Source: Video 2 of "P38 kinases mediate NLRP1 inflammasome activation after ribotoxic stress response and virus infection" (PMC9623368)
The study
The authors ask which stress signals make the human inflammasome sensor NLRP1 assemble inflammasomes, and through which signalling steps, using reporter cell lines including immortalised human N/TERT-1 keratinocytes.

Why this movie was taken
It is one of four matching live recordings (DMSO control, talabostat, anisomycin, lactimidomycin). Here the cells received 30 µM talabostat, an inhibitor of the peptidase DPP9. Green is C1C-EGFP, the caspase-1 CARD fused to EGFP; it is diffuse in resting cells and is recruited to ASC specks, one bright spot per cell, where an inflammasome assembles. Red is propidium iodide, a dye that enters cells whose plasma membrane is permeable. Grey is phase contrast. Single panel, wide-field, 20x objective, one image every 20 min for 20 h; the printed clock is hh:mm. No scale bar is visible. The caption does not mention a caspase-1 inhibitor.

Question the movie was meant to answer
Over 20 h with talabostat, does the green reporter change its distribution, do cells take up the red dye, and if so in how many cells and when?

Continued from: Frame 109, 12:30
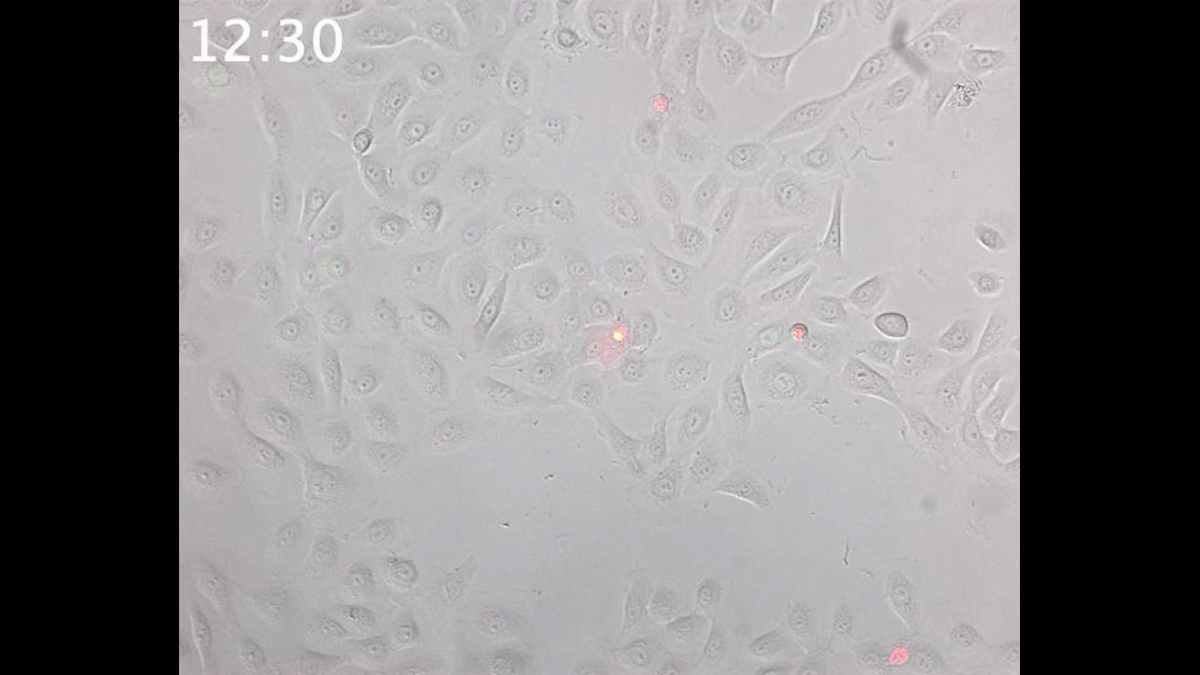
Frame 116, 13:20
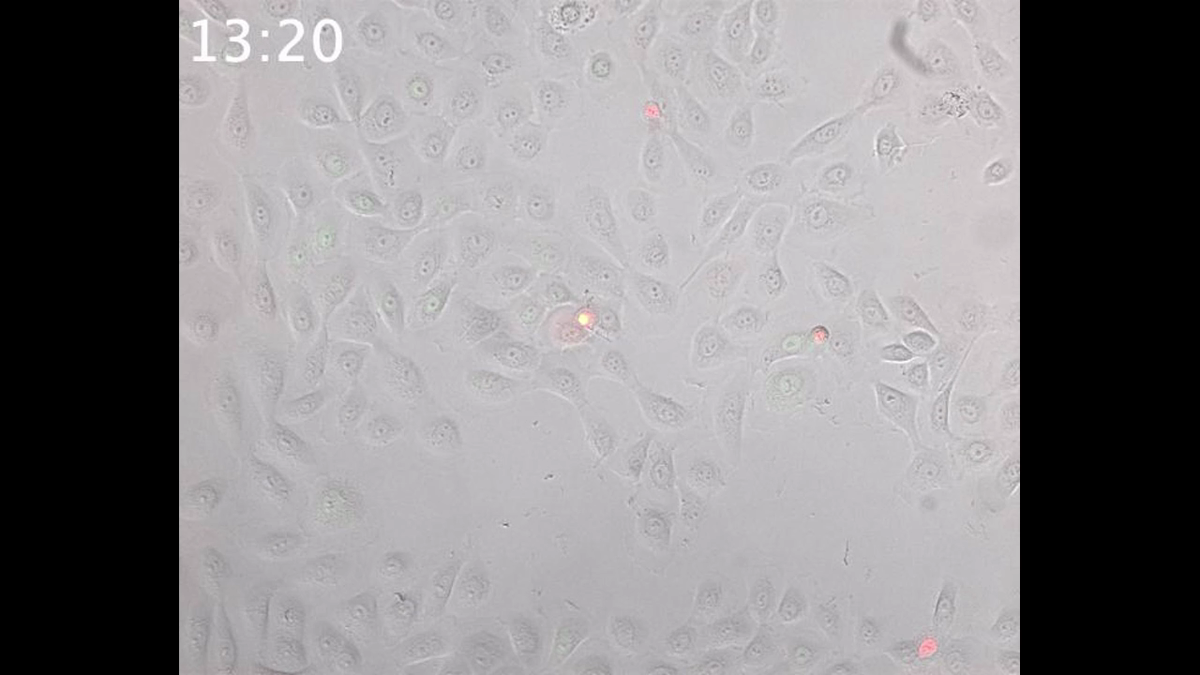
Inflammasome assembly still shows in only one cell at 13:20, but a second cell now has an ambiguous propidium iodide signal. A flat cell between the speck-bearing corpse and the older dead cell's group shows weak, granular staining from about 12:40 that persists to 13:20. It does not swell, shows no visible C1C-EGFP and never stains as strongly as the dead cells. It could be leaking slightly, but it could equally have taken up dye-bound debris or hold stain in vesicles, so I would not count it as pyroptosis.

The original C1C-EGFP spot stays compact more than three and a half hours after it formed, with neighbours pressed against the corpse. Visible expressers nearby keep diffuse reporter and exclude dye.

Mitosis continues: the large round cell in the right-hand group blebs as it divides around 12:50–13:00, and its dye-free daughters are spreading by 13:20. The small dark cell in the upper-left sheet respreads by 13:00 as one cell, so it had contracted without dividing. The upper-edge cell that shrank and blebbed earlier is compact again from 12:50, covers itself in small blebs at 13:10 and is smooth by 13:20; it still excludes dye, so this repeated blebbing has not led to death. Another dye-free cell above it is vesicle-rich at 13:00–13:20.

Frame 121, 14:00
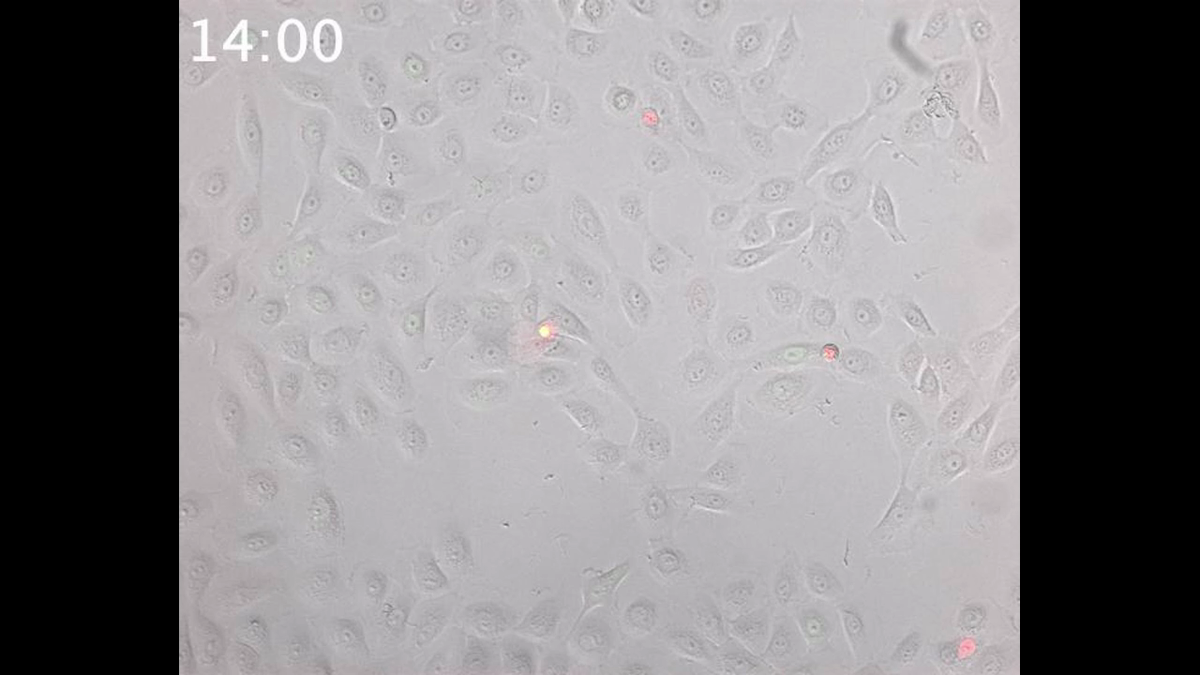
Inflammasome assembly remains confined to one cell at 14:00: no second convincing speck appears and no other cell newly takes up strong propidium iodide. In the corpse, the C1C-EGFP spot is still compact more than four hours after it formed, while the stained body loses its outline and becomes a diffuse haze. The spot and haze shift together as neighbours move around them, so living keratinocytes are probably displacing the remnant as it disintegrates. A persistent spot therefore reports past assembly, not necessarily ongoing caspase-1 activity.

Visible expressers, including one stretching out in the lower sheet, keep diffuse reporter and exclude dye. The weakly stained flat cell stays attached without swelling or brightening, further weakening a pyroptotic reading. The older dead cell stays at one end of its elongating reporter-positive neighbour, again consistent with dragging.

The compact daughters in the right-hand group respread. A small cell in the upper-left sheet rounds up from about 13:40 and is dark but dye-free, either entering mitosis or shrinking.

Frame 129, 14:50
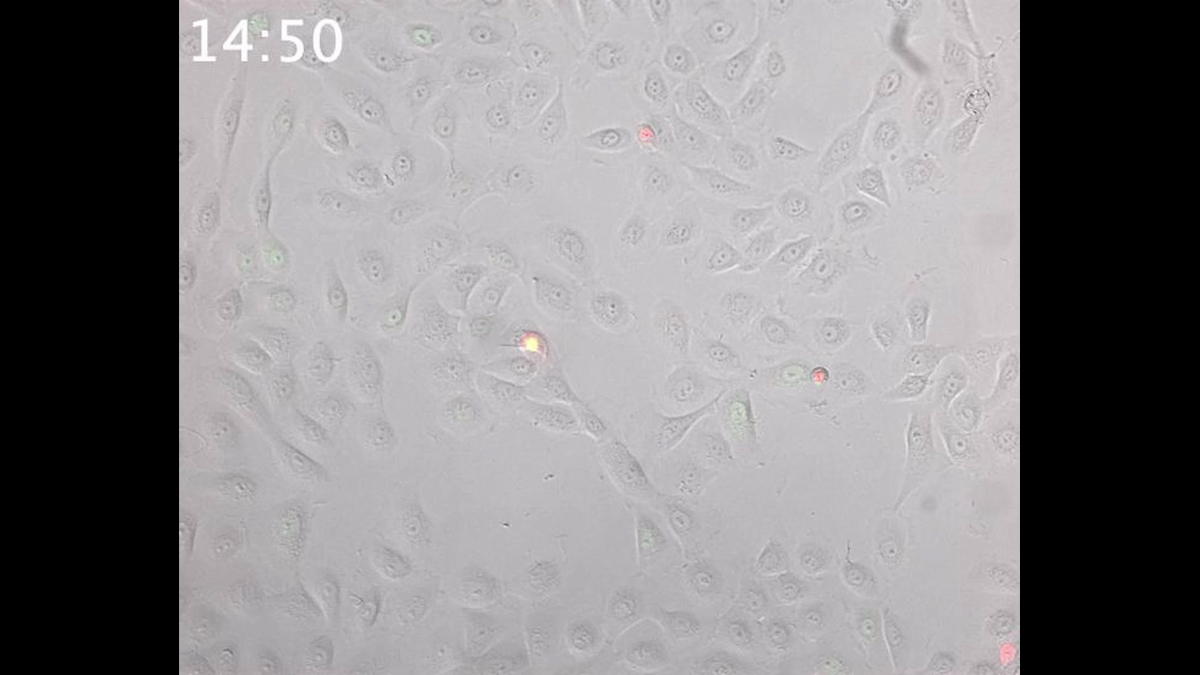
Inflammasome assembly still involves one visible cell at 14:50, while the living keratinocytes keep closing the gap between sheets. In the corpse, the C1C-EGFP spot persists about five hours after it formed. The propidium iodide haze that trailed it at 14:00 shrinks from 14:20 and by 14:50 is a tight, brighter patch around the spot. The remnant is probably being gathered up, either pulled together by crowding neighbours or engulfed by one of them. Its brightening and enlargement could also come from compaction or a focus shift, so they do not show renewed assembly.

The expresser in the lower sheet moves up by 14:20 and meets the chain of elongated cells leading away from the corpse. Another, near the older dead cell, narrows and its reporter brightens, mottled but without a dominant speck, which fits thickening. Both exclude dye.

Both suspected early deaths resolve. The compact cell beside the upper dead cell, the one that blebbed at 13:10, stretches into a dye-free spindle by 14:40. The small dark cell in the upper-left sheet respreads by about 14:20 without dividing, so it had contracted only transiently.

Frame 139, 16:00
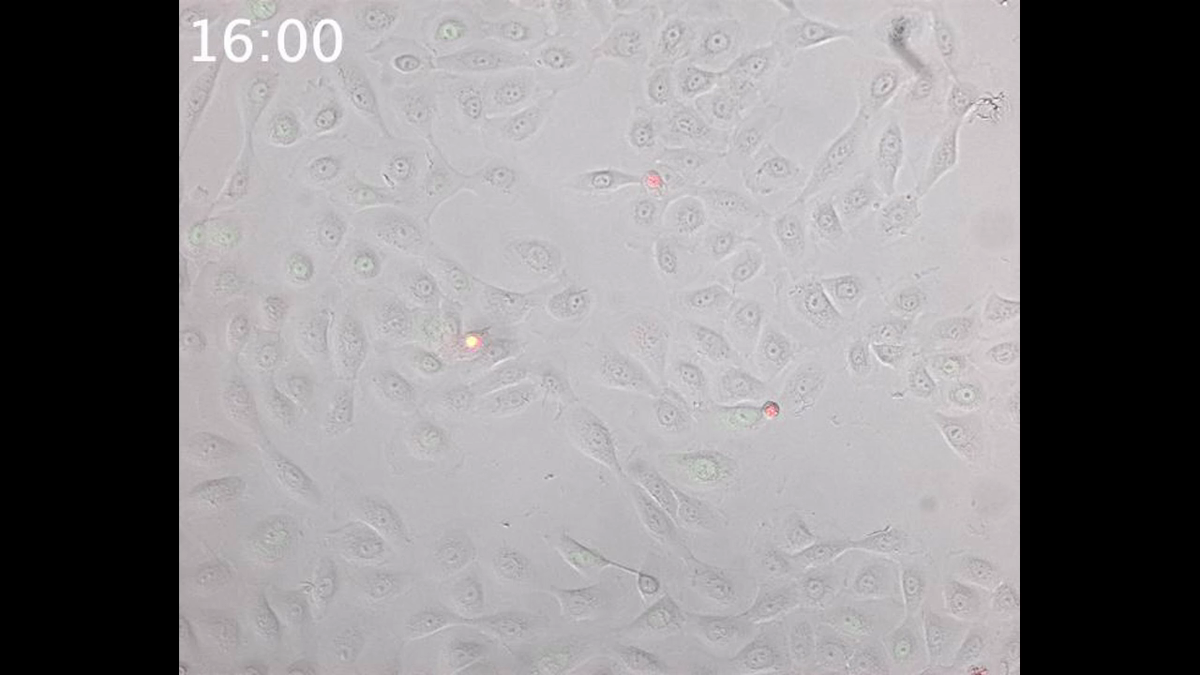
Inflammasome assembly still shows in a single cell at 16:00, with no second convincing C1C-EGFP speck and no strong new propidium iodide uptake. The original spot stays compact more than six hours after it formed and travels with its neighbours into the left-hand sheet. The stained remnant around it spreads again by 15:30 into an uneven, faint haze along adjacent cells, so the tight patch at 14:50 was not lasting compaction. Living cells are probably dragging and smearing debris; engulfment remains possible. Expressers beside the remnant keep diffuse reporter and exclude dye, so long contact with it has not visibly triggered them.

The older dead cell again moves with its reporter-positive neighbour, and the upper one shifts alongside a spindle-shaped cell. The expresser that narrowed by 14:50 spreads into open substrate and dims, confirming a thickness effect. The weakly stained flat cell remains attached. Clear mitotic rounding is scarce, perhaps by chance over this interval.

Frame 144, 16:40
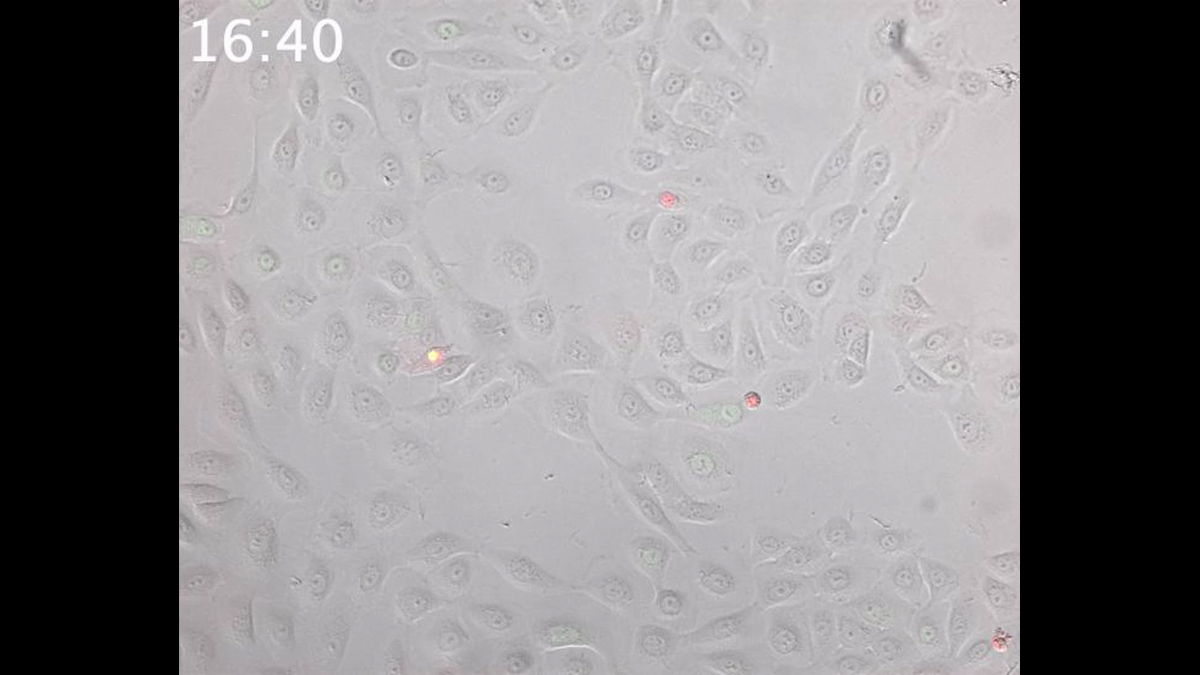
Inflammasome assembly remains limited to one visible cell at 16:40, and division, scarce over the last interval, is evident again. A cell at the margin of the left-hand sheet thickens by 16:10, is fully round at 16:20, splits into two vigorously blebbing bodies at 16:30 and lies as two flat, dye-free daughters by 16:40. Its C1C-EGFP brightens faintly with rounding and fades on spreading, again a thickness effect. The quick respreading shows that even violent blebbing here can be cytokinesis, not death.

The original speck stays compact seven hours after it formed, and its propidium iodide-stained remnant still moves with adjacent cells. The diffuse expresser in the lower sheet draws in its long process and joins a neighbour, without collapse of its reporter.

A strongly stained, crumpled cell comes into view at the lower right. It was already stained at the edge at 16:00, so its onset and any preceding speck were missed, and it cannot be scored as pyroptosis.

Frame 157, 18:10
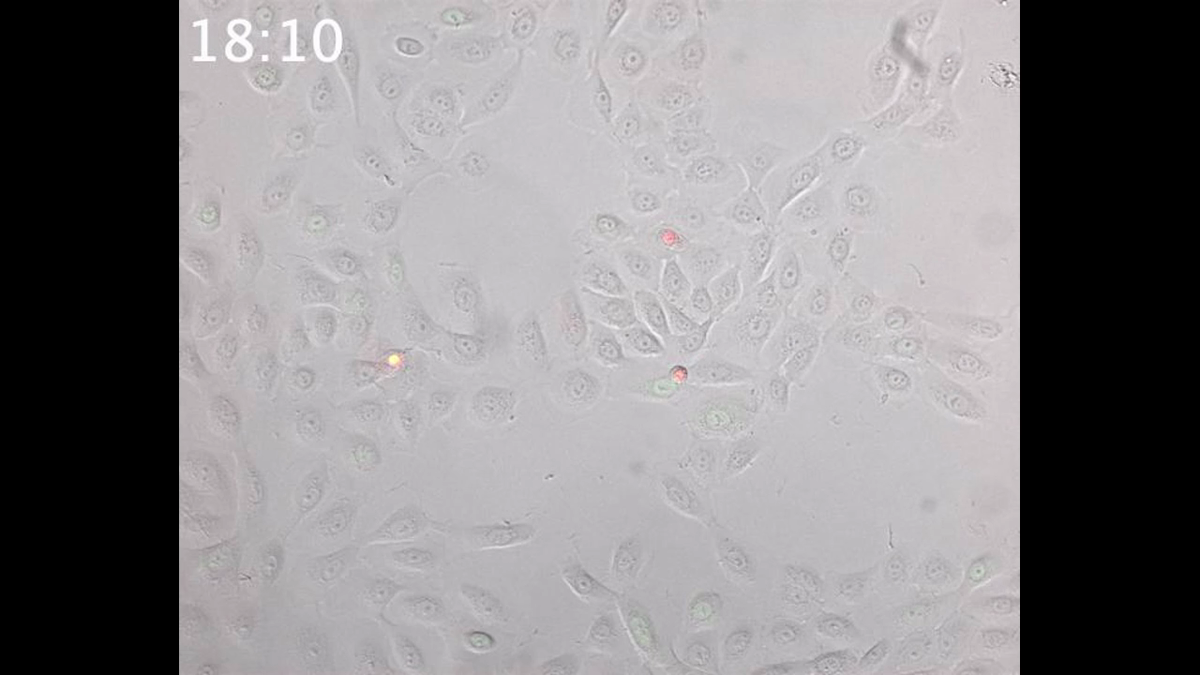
Inflammasome assembly still involves one visible cell at 18:10, and its neighbours remain healthy enough to divide close to the remnant. A cell a few cell widths from the speck is round by 17:30, with a line across it that is probably the metaphase plate. It cleaves by 17:40, and only one small round body remains at 17:50. By 18:10 both daughters have probably flattened, dye-free, so nearby pyroptotic debris has not visibly blocked mitosis.

The C1C-EGFP spot stays compact eight and a half hours after it formed, while the propidium iodide haze contracts and an adjacent cell overlaps it, again fitting dragging or engulfment. Other expressers keep diffuse reporter, including the one moving with the older dead cell. The weakly stained flat cell elongates and stays attached, so severe membrane failure is unlikely.

A compact, reporter-filled cell in the lower sheet stays oval from 17:30 to 18:10 without speck or dye; mitotic entry or early shrinkage remains possible. The crumpled dead cell has left the view by 17:50.

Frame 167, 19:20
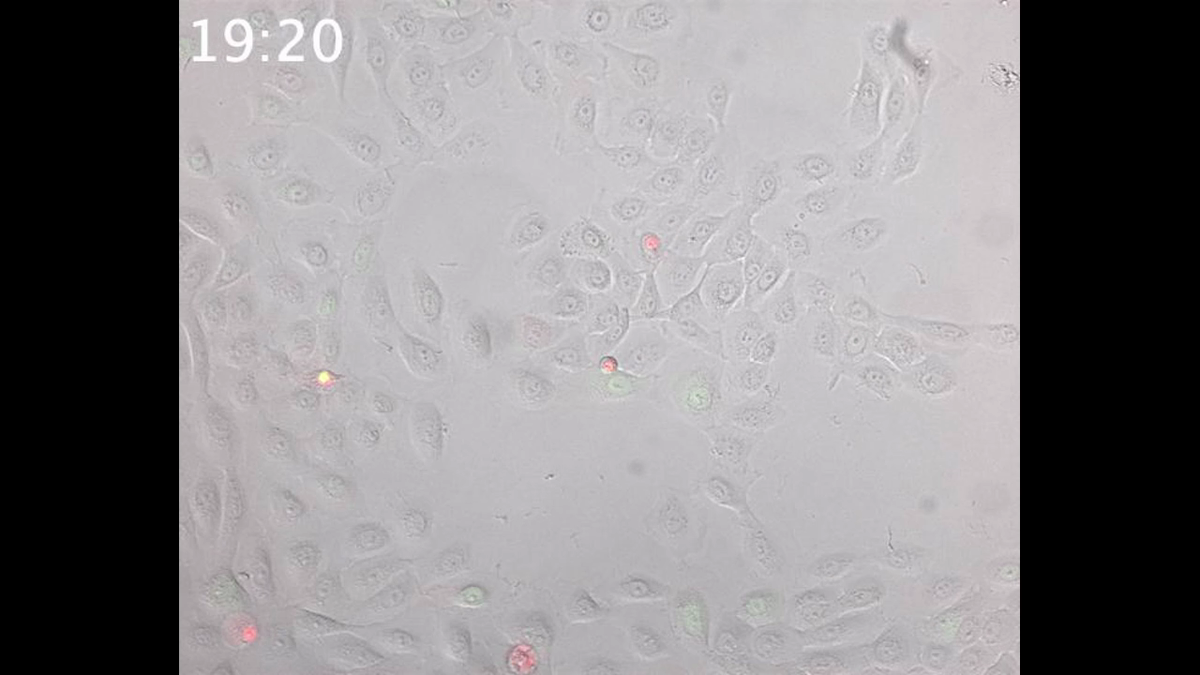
Membrane failure now appears in a second keratinocyte within view, eight and a half hours after the first permeabilisation. In the lower-left sheet, propidium iodide is at most a trace at 18:30, clear by 18:40 and strong by 19:00. By 19:20 a swollen, pale stained body has a brighter spot at its side, probably the condensed nucleus. This resembles the pyroptotic cell at 10:30, but no C1C-EGFP, diffuse or in a speck, is visible before or after dye entry. A low-expressing cell could have assembled one unseen, while another form of lytic death remains possible, so pyroptosis is only probable. The large expresser next to it keeps diffuse reporter and excludes dye.

A second stained body, large and coarsely textured, comes in from the lower edge between 18:40 and 19:00 as the sheet advances into view; its onset was missed.

The original C1C-EGFP spot stays compact nearly ten hours after it formed, on its collapsed, dye-stained remnant. The oval expresser loosens by 18:30 without visible division or dye, weakening the early-shrinkage reading. Most cells remain attached, so talabostat's effect, if these events are due to it, is still sparse and asynchronous.

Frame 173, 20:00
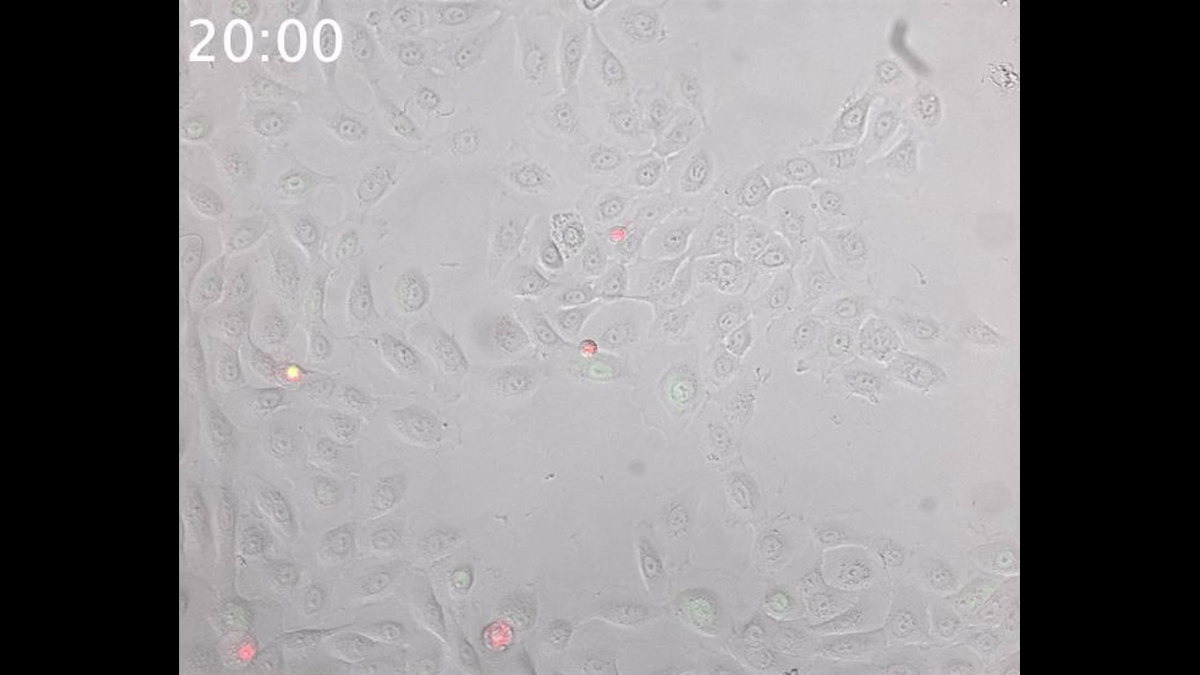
Talabostat's twenty hours end with sparse, asynchronous events: one visible expresser assembled a speck, and most keratinocytes remain attached and dye-free. The first C1C-EGFP spot is still compact more than ten hours after it formed, on its stained remnant, while adjacent expressers stay diffuse.

The cell permeabilised since 18:40 keeps its propidium iodide and its pale, swollen body beside a bright, probably nuclear spot. It still shows no speck, so pyroptosis remains only probable; its large expressing neighbour excludes dye. The coarse stained body at the lower edge and the two older dead cells also persist, with no strong new uptake.

Beside the upper dead cell, the cell that had recovered from blebbing as a spindle is vesicle-rich again and contracts into a compact body by 20:00. It excludes dye and shows no speck. Because it shrank, blebbed and respread earlier, this is more likely a reversible contraction or stress than commitment to death, though its outcome lies beyond the recording. The weakly stained flat cell remains attached.

Low reporter expression may hide other specks. In the matching DMSO recording no cell forms a lasting speck and none is seen becoming stained within view, which supports a talabostat effect, but two onsets are too few to establish it.

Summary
From other work, DPP9 restrains the freed C-terminal UPA-CARD fragment of NLRP1 [PMC8081665]. Talabostat weakens this restraint, so fragments can seed ASC, which recruits caspase-1; gasdermin D pores then permeabilise the cell. The movie follows only the last events: C1C-EGFP gathering into a speck and propidium iodide entering.

For over nine hours, keratinocytes migrated and divided, and C1C-EGFP stayed diffuse, brightening only as cells rounded. By 09:30 one flat, non-dividing expresser, next to a neighbour that had just divided, began to collapse its reporter into one spot, intense by 09:40. It still excluded dye at 10:00, was stained by 10:10 and was swollen by 10:30. Its speck remained compact to 20:00 while the corpse collapsed and moved with its neighbours. A second cell was permeabilised from 18:40 and swelled, without a visible speck. Other expressers stayed diffuse, and most cells stayed attached and dye-free. Several cells blebbed or shrank and then respread, so those changes alone did not mark death. Activation was therefore late, sparse and asynchronous, probably because few cells accumulate enough free fragment to seed ASC.

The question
The movie answers partly. C1C-EGFP did redistribute, but convincingly in only one cell (09:30–09:40), which took up propidium iodide about 40 minutes later (10:10–10:30). One further cell, without visible reporter or speck, was seen to become strongly stained (18:40–19:00). About three cells were stained at the start, and several stained cells seen later entered from the edges with unobserved onsets; one flat cell stained only weakly from about 12:40. Frames 12:30, 16:00 and 20:00 show the lasting speck and the mostly unstained population. The matching DMSO recording has about six stained cells at the start, but no lasting speck and no staining that begins within view. In the anisomycin recording many specks appear, about ten bright spots by 04:00 and about sixty by 11:30, so the reporter can show widespread assembly. These comparisons support a talabostat effect, but one speck in one field cannot establish it. Low reporter expression and cells crossing the view prevent a reliable percentage, and pyroptosis needs caspase-1 or gasdermin D tests.

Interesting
1. Only two cells became strongly permeable within view in 20 hours, whereas other work reports extensive death of human keratinocytes with the same inhibitor [PMC8081665]. The sparse response is clear in this field; its cause is not. A small field, a later response, or limited release of the C-terminal fragment are all possible. Many fields followed beyond 20 h, a dose series and measured DPP9 activity would separate these.

2. Living keratinocytes apparently carried the speck-bearing remnant for hours (12:30–20:00), while adjacent expressers stayed diffuse. The persistence and absence of visible spread are fairly secure; engulfment and the speck's remaining activity are unknown. Membrane-labelled neighbours, confocal imaging and purified specks added to reporter cells could distinguish dragging from uptake and test spread.

3. A cell swelled and became permeable after 18:40 without a visible speck. It might have assembled an inflammasome below reporter detection, or died by another lytic route. The permeabilisation is clear; the mechanism is uncertain. ASC staining, with NLRP1, caspase-1 or gasdermin D knockouts under talabostat, would separate these.

